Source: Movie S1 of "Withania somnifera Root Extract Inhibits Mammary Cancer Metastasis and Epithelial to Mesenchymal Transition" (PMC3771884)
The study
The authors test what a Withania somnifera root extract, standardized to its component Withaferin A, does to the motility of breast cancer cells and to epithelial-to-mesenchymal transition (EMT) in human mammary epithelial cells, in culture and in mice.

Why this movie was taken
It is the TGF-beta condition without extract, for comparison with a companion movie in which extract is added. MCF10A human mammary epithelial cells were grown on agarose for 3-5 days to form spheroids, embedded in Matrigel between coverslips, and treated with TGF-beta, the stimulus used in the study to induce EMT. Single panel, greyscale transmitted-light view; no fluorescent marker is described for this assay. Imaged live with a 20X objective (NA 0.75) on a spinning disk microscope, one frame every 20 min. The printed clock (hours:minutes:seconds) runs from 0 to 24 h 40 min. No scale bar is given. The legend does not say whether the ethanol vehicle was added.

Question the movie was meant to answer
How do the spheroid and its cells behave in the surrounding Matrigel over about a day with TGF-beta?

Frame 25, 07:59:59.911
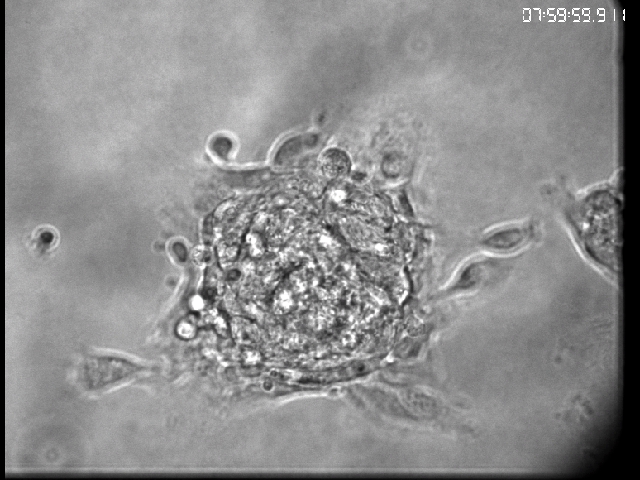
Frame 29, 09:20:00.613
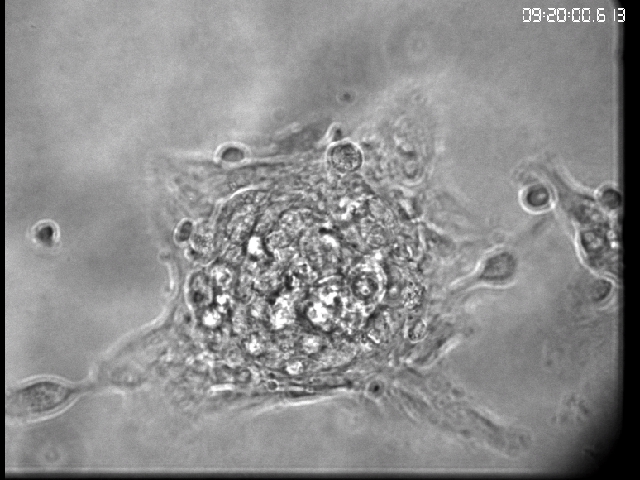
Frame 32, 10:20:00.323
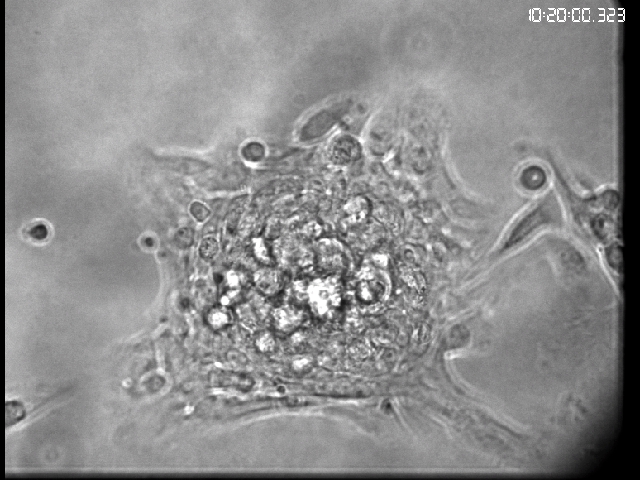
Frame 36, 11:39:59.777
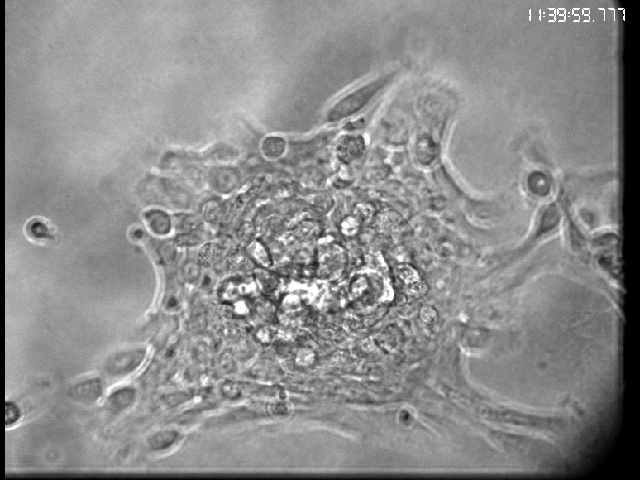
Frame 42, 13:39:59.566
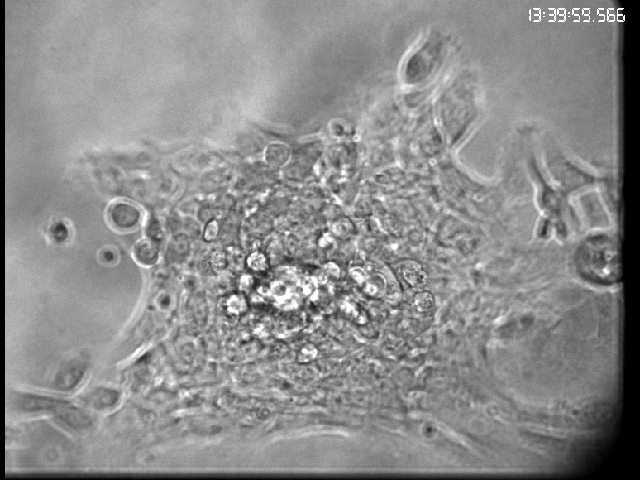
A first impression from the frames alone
Long-lived bullseye, a round body inside a ring with a bright crescent, possibly cell-in-cell. Seen: from about 8:20 a round body sits inside a second outline with a bright crescent on one side. It stays recognisable to about 14:00 while its neighbours rearrange. Established: MCF10A cells held without matrix attachment can undergo entosis, in which one live cell enters another, and these spheroids spent days on agarose. Inference: the nested outline may be an internalised cell in a vacuole, so the core could be cleared by cell-in-cell invasion as well as ordinary death and debris uptake. Two overlapping round cells would look similar.

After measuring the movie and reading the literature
A bullseye-shaped body in a spreading cell ball
One target-shaped body really does sit in the core of one spreading spheroid for about two hours as a clear bullseye, but a lone rounded cell in the same movie made rings of the same size, so the picture cannot show whether one cell is inside another.

The decisive tests cannot be run here: there are no membrane, nuclear or vacuole labels and no z-stack. What follows concerns one body in one spheroid.

The spheroid flattens as its cells crawl into the gel, leaving a bright refractile core. To the right of it a target-like body appears at about 8:40, with a bright centre, a dark ring at 10.5 px and a bright ring at 19 px. It is real: in 4 consecutive frames it is the strongest of 163-172 such patterns in the spheroid. It is not unique, since other spots in the core score as high in other frames. The score was chosen after seeing the object, and an earlier radial score ranked it only 6-26. The lifetime was overstated: the bullseye is clear for frames 27-34, a little over two hours; in frames 35-38 it becomes a round outline with an off-centre patch and a wedge-shaped crescent; from frame 39 it breaks up.

Is one cell inside another? The controls pull both ways. A rounded cell standing alone by the smaller cluster shows rings at 10 and 18.5 px and passes the ring score in 8 of 11 frames. A single cell can therefore look like this. But only 1 of the 5 round bodies I tracked did so for long; most have a dark centre and one halo. Nor does the whole profile of the matching cell agree well with the bullseye. The single-cell reading is thus possible, not demonstrated.

The crescent's brightest part is mostly above in early frames and at right later, and in frames 36-43 it continues into a neighbour's edge. This suggests packed cells at least as much as a host nucleus (inference). Figure 4E appears to show the same spheroid at another focal plane, with a ringed spot at nearly the same place at 10 h. That makes an accidental overlap less likely, but a single refractile sphere would also give rings at two planes, and the match was made by eye.

The companion movie shows no clear bullseye (0 of 1), but its spheroid stays compact and dim.

The paper discusses only invasion here. Entotic corpse vacuoles in MCF10A are known, as is entosis after detachment and proof of light-microscopy candidates by electron microscopy. I put a single rounded or dying cell at about 35%, cell-in-cell at 30% and packed cells at 30%. The wider claim, that cell-in-cell invasion clears the core, has no support from one unlabelled object.

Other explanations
1. Cell-in-cell (live entosis or an engulfed corpse), about 30%. For: round nested outlines with a crescent; core and ring near-concentric over 7 frames; a ringed spot near the same place in the Figure 4E 10 h panel, apparently another focal plane of the same spheroid (registered by eye, inference); most single bodies do not look like this. Against: 0 entry events seen; no membrane, nucleus or vacuole shown; the crescent's brightest part changes place and in frames 36-43 continues into a wedge-shaped neighbour.
2. Two or more overlapping or packed cells, about 30%. For: crowded, rearranging core; the wedge-shaped neighbour; similar high scores elsewhere in the core for two or three frames. Against: near-concentric for 7 frames (offset up to about 3.5 px against ring radius 19); ringed in the Figure 4E plane too.
3. Chance texture, under 5%: rank 1 in 4 consecutive frames at a steady place.

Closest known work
Nearest: PMC5813257 (opened, passages): MCF10A entotic corpse vacuoles imaged with LC3, LAMP1 and DNA. Same cell line; it has markers, but the passages read concern no spheroid and no TGF-beta.
PMC5505699 (opened, passages): 8 h in suspension gives about 10% cell-in-cell in 16HBE control cells. Same trigger (detachment); other cell line.
PMC5624876 (opened, passages): MCF7 and A431 entosis, 13 MCF7 cells filmed, round inner cell, crescent outer nucleus, proof by correlative electron microscopy. Similar look; proof differs.
PMC10907354 (opened, passages): review citing release of internalised MCF7 and MCF10A cells.
PMC10418304 (opened, passages): criteria for entotic figures in stained sections, needing at least four of six nuclear, cytoplasmic and vacuole features.
Left as new: only an unproven candidate in a TGF-beta-treated MCF10A spheroid. No report of that setting came up in my searches of titles and abstracts, a limited search.

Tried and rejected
Radial-variance score: went against the finding, ranking the body only 6-26 in frames 26-34, because it prefers isolated bodies on plain background; replaced by the centre-dark-bright score, chosen after seeing the object, so the ranks are descriptive. First null with random points used fewer offsets than the test; replaced by the whole-movie scan. Whole-profile correlation did not support a match with the isolated cell. The isolated-cell track is not valid before frame 30 and fails from frame 39, when it elongates. The mark at (111,256) was empty. In a check the late-left-round and bud tracks may drift in some frames. No pixel size used: the Figure 4E scale bar has no stated length in the legend.

